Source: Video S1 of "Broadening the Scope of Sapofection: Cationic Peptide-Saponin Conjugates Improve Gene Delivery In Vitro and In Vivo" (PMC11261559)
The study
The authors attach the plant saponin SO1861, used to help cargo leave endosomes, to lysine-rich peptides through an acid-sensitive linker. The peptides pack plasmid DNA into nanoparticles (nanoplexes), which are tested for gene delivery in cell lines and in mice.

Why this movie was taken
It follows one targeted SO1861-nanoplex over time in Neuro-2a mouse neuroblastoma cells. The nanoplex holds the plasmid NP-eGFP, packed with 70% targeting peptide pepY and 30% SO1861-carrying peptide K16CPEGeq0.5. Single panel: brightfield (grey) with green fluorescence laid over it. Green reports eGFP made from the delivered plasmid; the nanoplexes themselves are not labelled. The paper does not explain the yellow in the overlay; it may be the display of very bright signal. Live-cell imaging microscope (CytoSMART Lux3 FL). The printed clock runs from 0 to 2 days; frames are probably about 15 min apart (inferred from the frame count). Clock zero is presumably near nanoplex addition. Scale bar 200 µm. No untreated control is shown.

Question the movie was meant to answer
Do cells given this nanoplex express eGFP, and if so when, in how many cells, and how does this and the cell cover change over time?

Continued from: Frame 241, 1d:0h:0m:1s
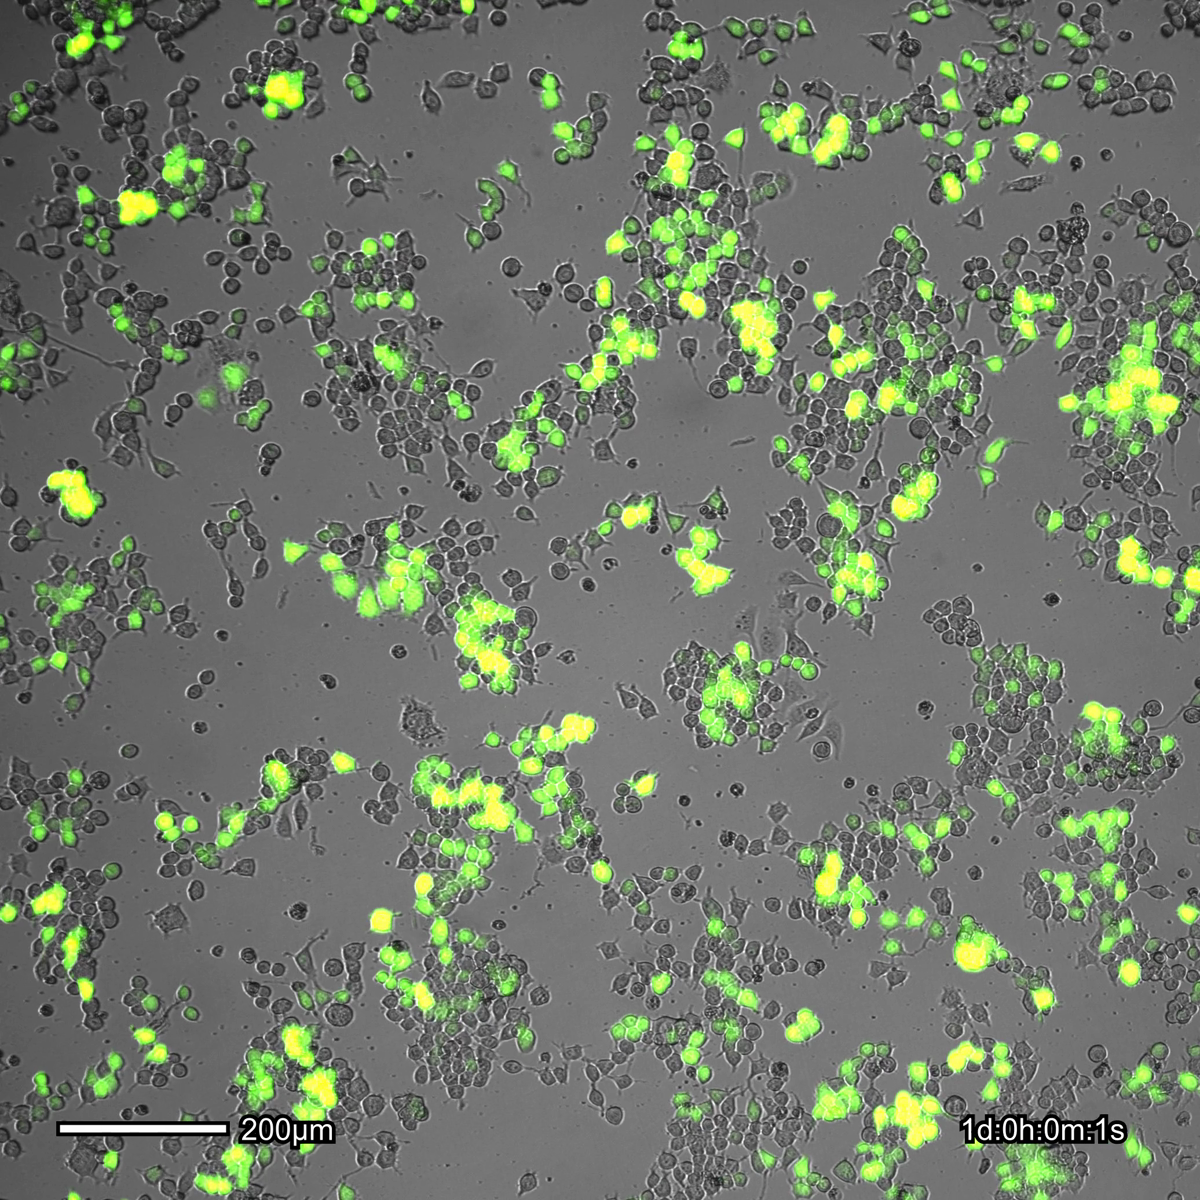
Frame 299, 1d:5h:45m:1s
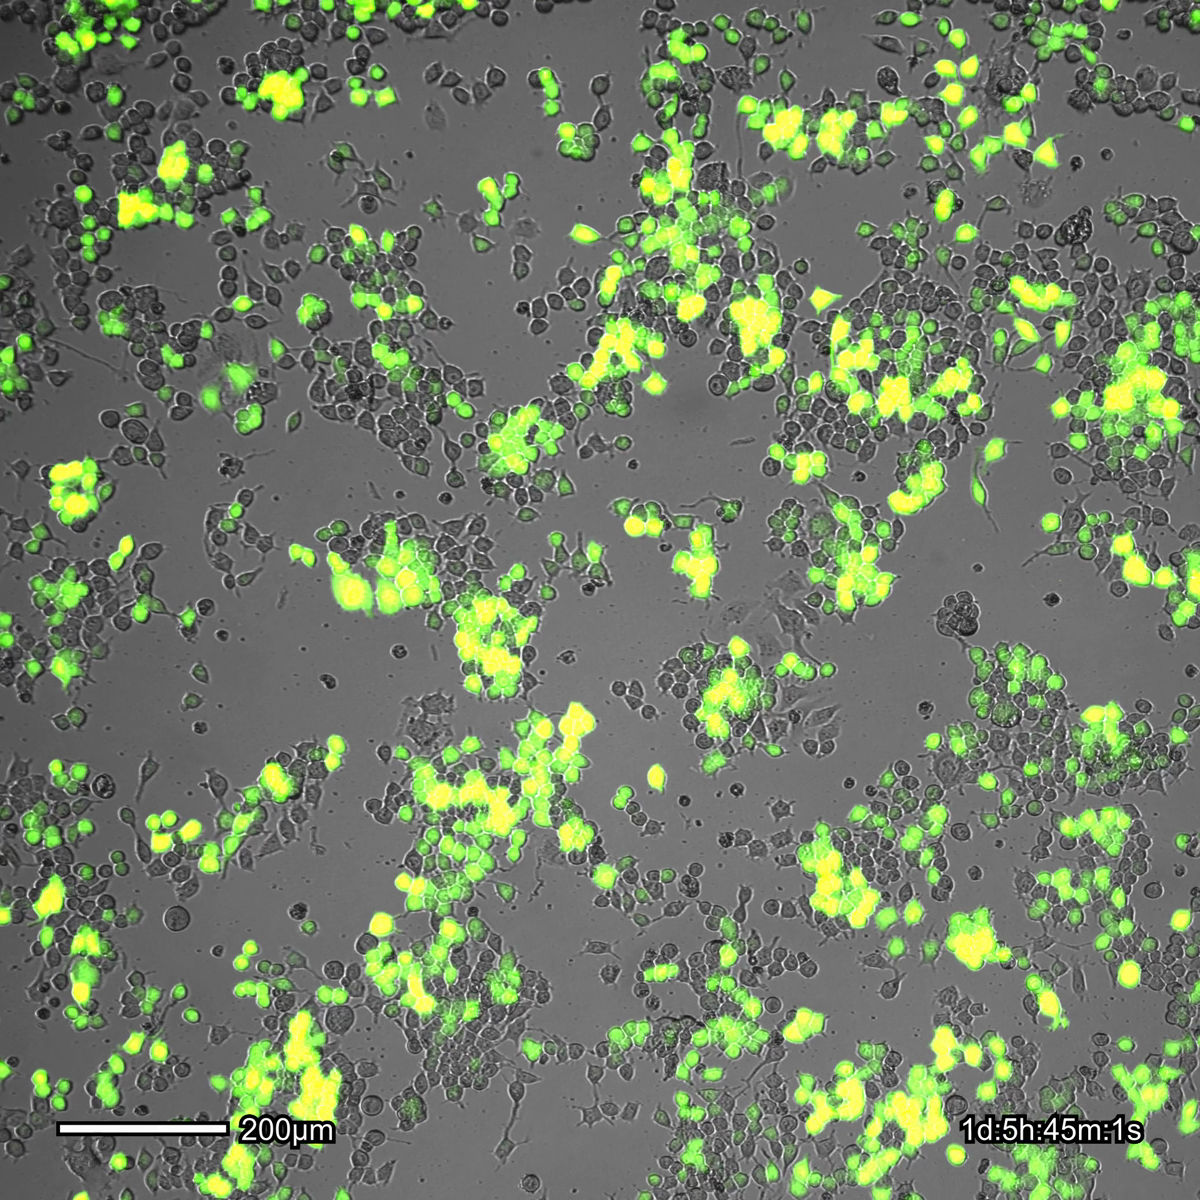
Recruitment and accumulation now run side by side. Positive cells increase by about 40% in under six hours while total cell number rises by only about 12%, so division of earlier carriers cannot account for it: dark cells are still turning on at 30 h, and roughly 30-45% of the culture is now positive. The saturated area also doubles. In the large cluster right of centre, many moderately bright cells reach display saturation, so their plasmids probably remain active and synthesis still exceeds eGFP loss and dilution by division. Weak new signal in a previously dark small group just left of that cluster's lower neighbour again supports late onset. The clusters left of the upper centre and at lower centre keep many dark cells, so delivery remains incomplete.

In the cluster left of centre, a few bright cells flatten and broaden, one to about 50 µm across. Brightfield shows each as a single cell with its own border, so spreading explains their width better than overlap or glow; whether fusion or a missed division contributed cannot be told.

Fates also diverge. One dark group toward the right edge gathers from a loose patch into a tight rosette within about two hours, with its cells still distinct, while nearby expressers keep extending processes. A separate round, granular body farther up the right side, present since about 2 h, simply persists.

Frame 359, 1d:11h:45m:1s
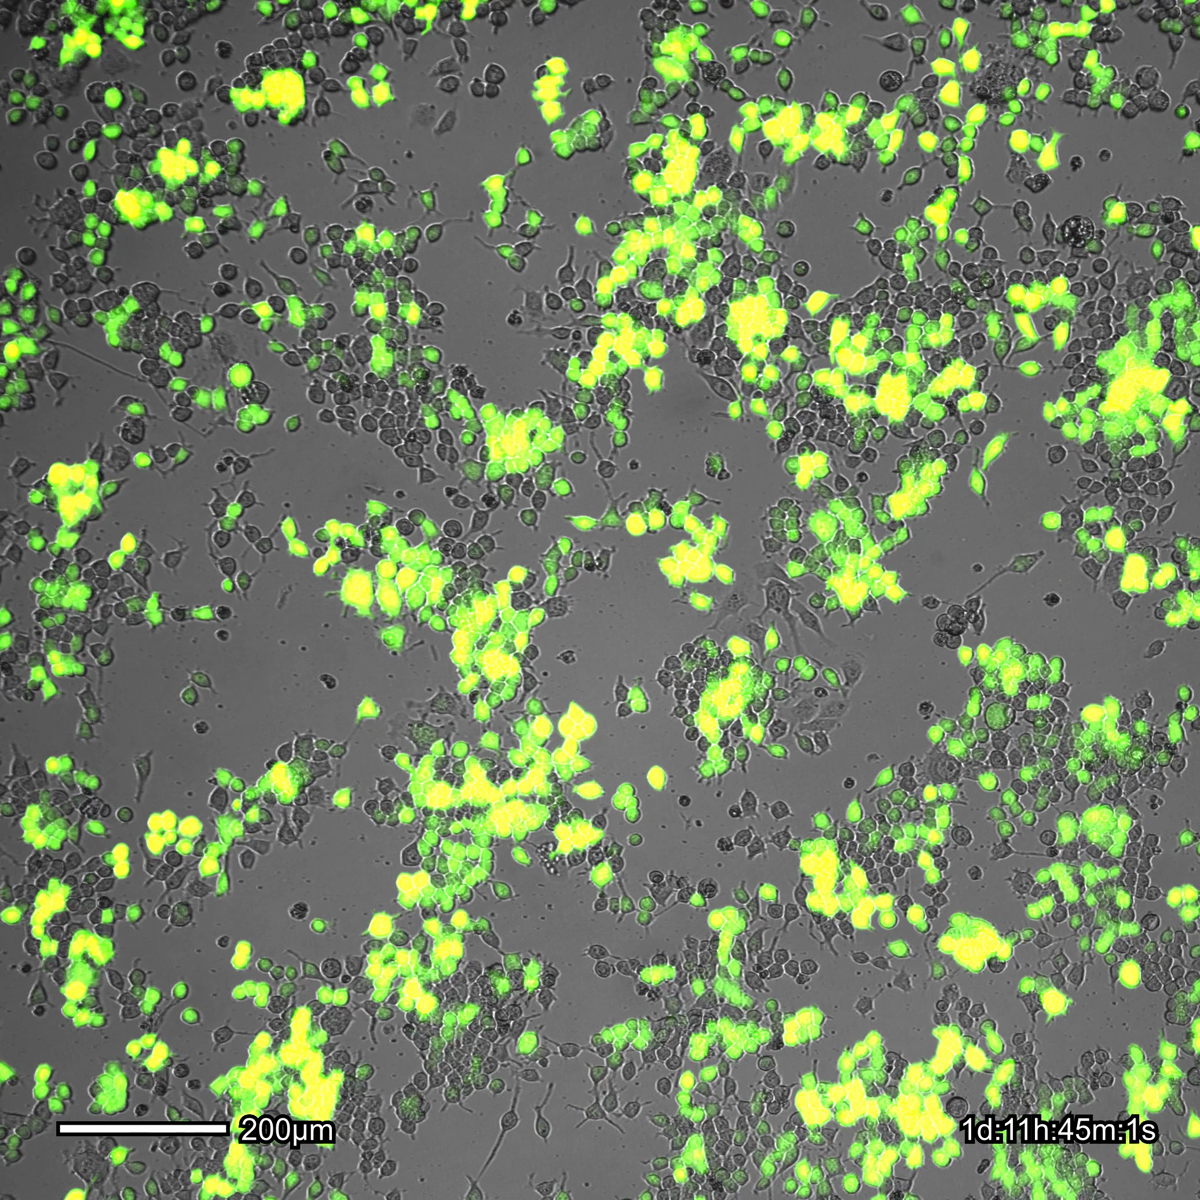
Cells that already carry active plasmid keep filling with eGFP, while recruitment slows: positives grow by about a quarter, still faster than the 8% rise in cell number. The short column near the top, left of centre, goes from moderate to saturated signal, and the right-edge cluster develops a larger saturated core, so synthesis still exceeds loss and dilution at about 36 h. The dark margins of the large cluster right of centre persist. Those cells may lack nuclear plasmid or express too little to see; saturation hides any plateau in the brightest cells.

Left of centre, the broad bright cells remain single flattened cells and put out spiky edges, so they are well attached rather than overlapping. Just below them, a lit cell flattens onto a small, dark, round body that had lain still for hours, and the two stay together. It could be taking up a dead cell, but simple sticking is possible.

Expressers still reorganise: a compact central column opens into a broader patch. A faintly lit spindle cell bridges by a long process to the dark rosette toward the right edge, whose cells begin to separate, so compaction there did not mean death. The granular body farther up keeps its round shape. Growth is slowing but mass loss is absent, and large gaps remain.

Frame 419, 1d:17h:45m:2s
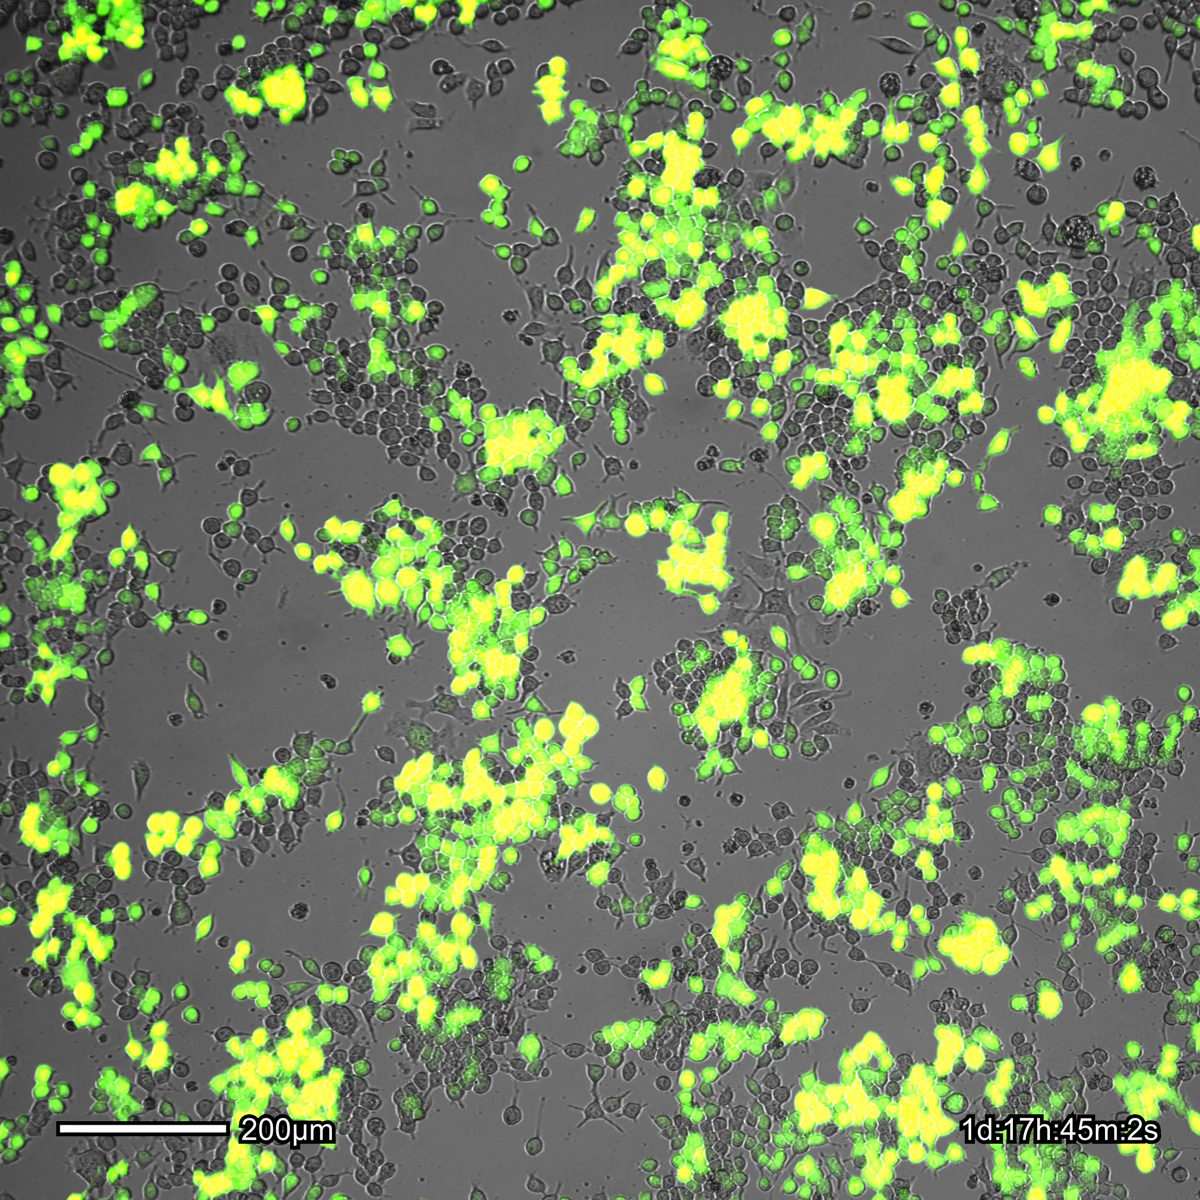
The culture is settling into an established expression pattern: carriers mostly maintain or deepen their eGFP, and few dark cells join them. The patchwork of bright and dark groups is largely preserved over six hours, including many dark cells at the margins of the large cluster right of centre. Those cells have probably missed delivery or silenced their plasmids. Recruitment has not stopped, however: weak signal extends through the chain left of the lower centre, and parts of the lower-centre cluster brighten. Late plasmid entry or slow accumulation could explain both. A near-balance between synthesis and loss is possible, but saturation hides it in the brightest cells.

Adhesion and motility continue. Bright cells in the upper right spread into a longer chain, and a lit cell left of centre is linked by thin processes to its neighbours. The spindle cell's long bridge to the dark ball shortens, and that ball loosens, so its earlier compactness was probably reversible clustering. The separate granular ball stays compact. Cover changes little.

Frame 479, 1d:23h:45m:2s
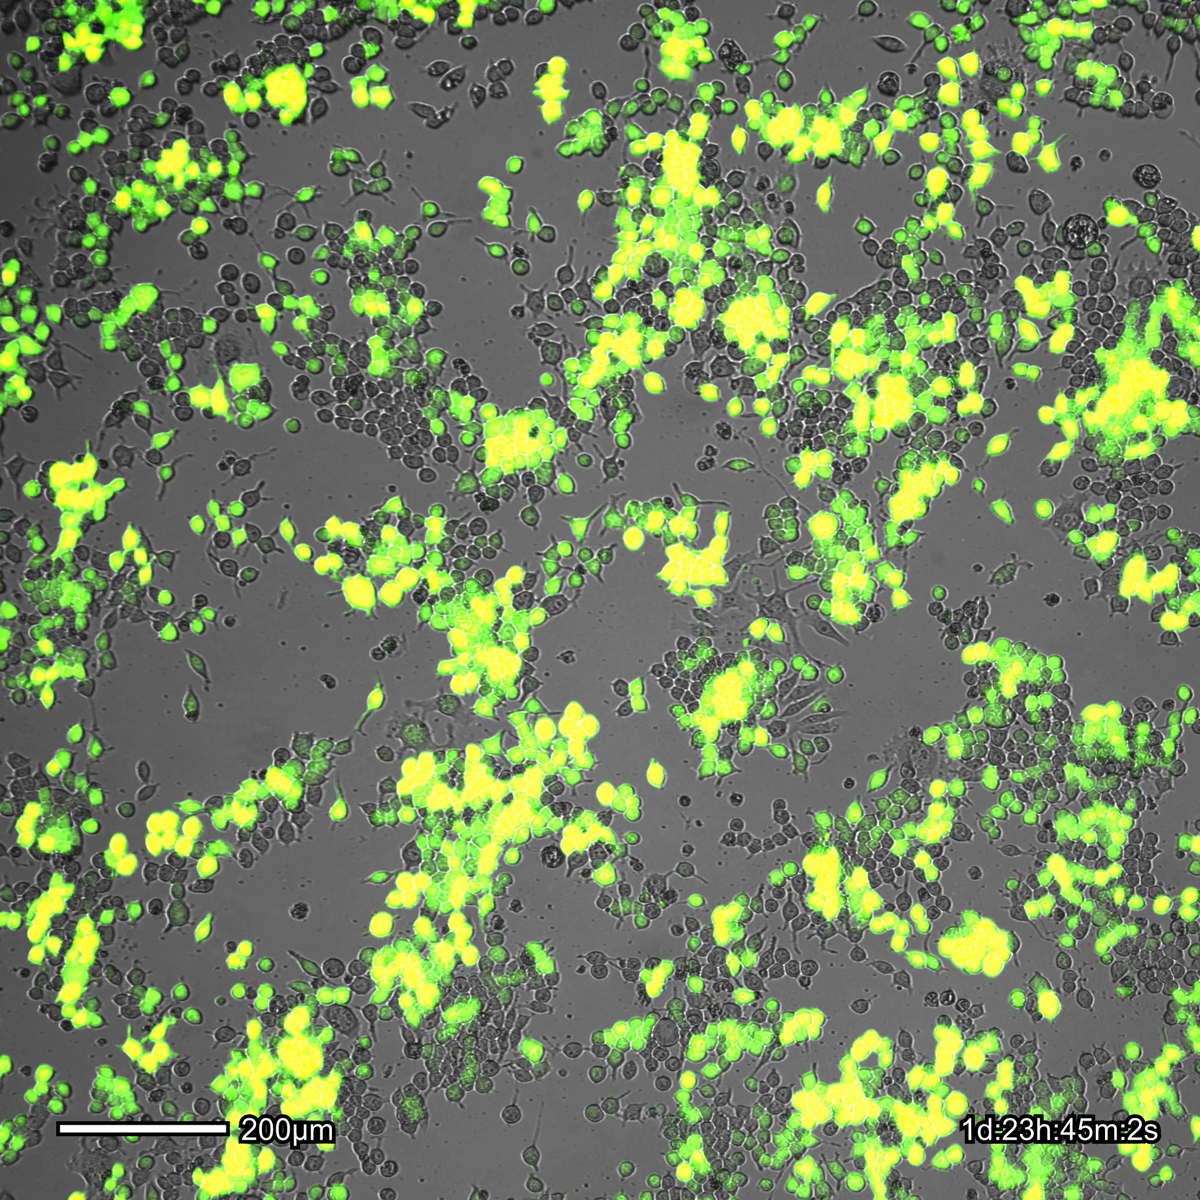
Established carriers are now holding expression close to a balance between eGFP production and loss, with the same patchwork of bright and dark groups. A lower-left column brightens toward saturation, while part of an upper-left cluster falls below it; dilution by division, plasmid loss or simply less cell overlap could explain the fall. Late recruitment persists at a low rate: weak signal appears in a mostly dark group left of centre, although lit cells could also have moved in.

Carriers still behave like adherent cells. One saturated cell leaves the upper-right chain and stands alone on bare substrate as a spindle. Large, flat cells near the centre stay dark but repeatedly reshape their margins, so they are alive despite lacking visible eGFP. The granular ball remains compact.

Cover hardly changes. By two days, delivery is productive but incomplete, with no mass loss; without an untreated control, milder toxicity or slowed growth cannot be excluded.

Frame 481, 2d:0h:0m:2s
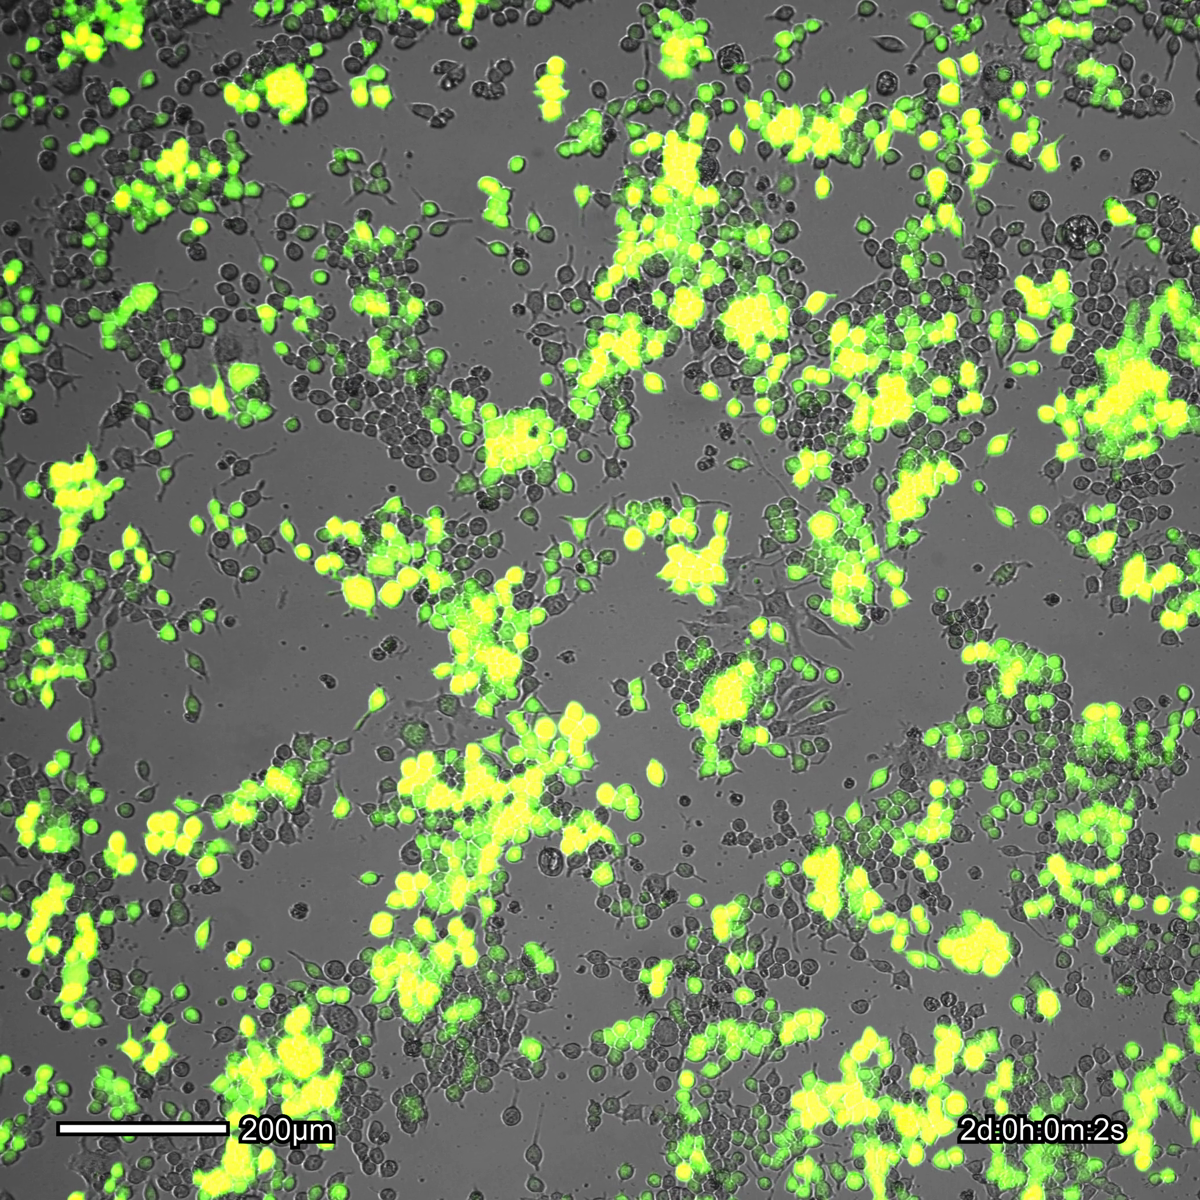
Over these last fifteen minutes the carriers neither gain nor lose eGFP visibly, and the same bright and dark neighbours persist. That is expected of a stable protein: its level integrates hours of synthesis and loss, so this short interval cannot test the near-balance I proposed, least of all in saturated cells.

Cell shape, which depends on the cytoskeleton and adhesion, can change much faster. The lone saturated cell below the upper-right chain draws in its pointed ends and shortens. By contrast, a spindle to the right of the large right-hand cluster simply keeps a thin process at each end, one pointing toward a small lit neighbour, as it did before the interval began. Some expressers therefore remodel within minutes while others hold a settled, neurite-like shape. Near the granular body, a dark, pointed cell rounds up in place; this could be entry into mitosis or loss of adhesion, and the movie ends before its fate shows. The granular body itself stays compact, and cover is unchanged.

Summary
Peptides pack the plasmid into particles that cells must take up. SO1861, freed by endosomal acid, should help DNA escape; DNA must then enter the nucleus and be expressed. The movie shows only the last step, eGFP. No cell is convincingly positive at 0 h. About a dozen are weakly lit by 6 h 15 min, a little over a hundred by 12 h 15 min, about 350-440 by 18 h and some 600-900 by 24 h. Several of the first lit pairs are daughters of cells that divided 1 to 1.5 h earlier. Recruitment stays strong to about 30 h, then slows while carriers accumulate stable eGFP; by 42-48 h the pattern of bright and dark cells is largely settled. Small, mostly round cells gather, spread and extend processes. Cell number nearly doubles in the first day and reaches about 2.4 times its starting value by 48 h, with little growth after 36 h. Expressers keep moving, and scattered cells look dead or dying without mass loss.

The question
Yes: these cells express eGFP, faintly in one cluster from about 5 h and clearly by 6 h 15 min, with broad recruitment through 30 h and brighter signal to 48 h. Roughly 5-7% of cells are positive at 12 h, 15-19% at 18 h, a quarter to a third at 24 h and 35-55% at 48 h; crowding and glow between neighbours make the late values rough. Many dark cells remain. Cover rises steadily, leaving gaps. The movie answers timing and trend clearly, but late levels only partly, since the brightest cells saturate. A drop in all signals at 8.5 h comes from the imaging. Without controls it cannot show that SO1861 or targeting caused the success, or exclude mild toxicity.

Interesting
At least four early pairs light up together soon after a visible division, and stay similar in brightness. Plasmid probably entered as the nuclear envelope re-formed, as in HeLa and U2OS cells [PMC8776997]. The sequence is clear; the cause is inferred, and some divisions give dark daughters. Track labelled plasmid with a nuclear marker, and block the cell cycle.

Large, flat cells beside a central cluster stay mostly dark while reshaping their margins. They may divide rarely, take up little, or spread weak eGFP too thinly to see. Measure EdU incorporation, a senescence marker, labelled-nanoplex uptake and total eGFP per cell.

A round, dark, granular body on the right side is present by about 2 h, before any eGFP, enlarges from about 30 to 45 µm and persists to 48 h among living cells. It may be a vacuolated giant cell or a tight aggregate, alive or dying; its early presence does not tie it to expression. Use nuclear, caspase and membrane-integrity dyes, with untreated and SO1861-free controls.

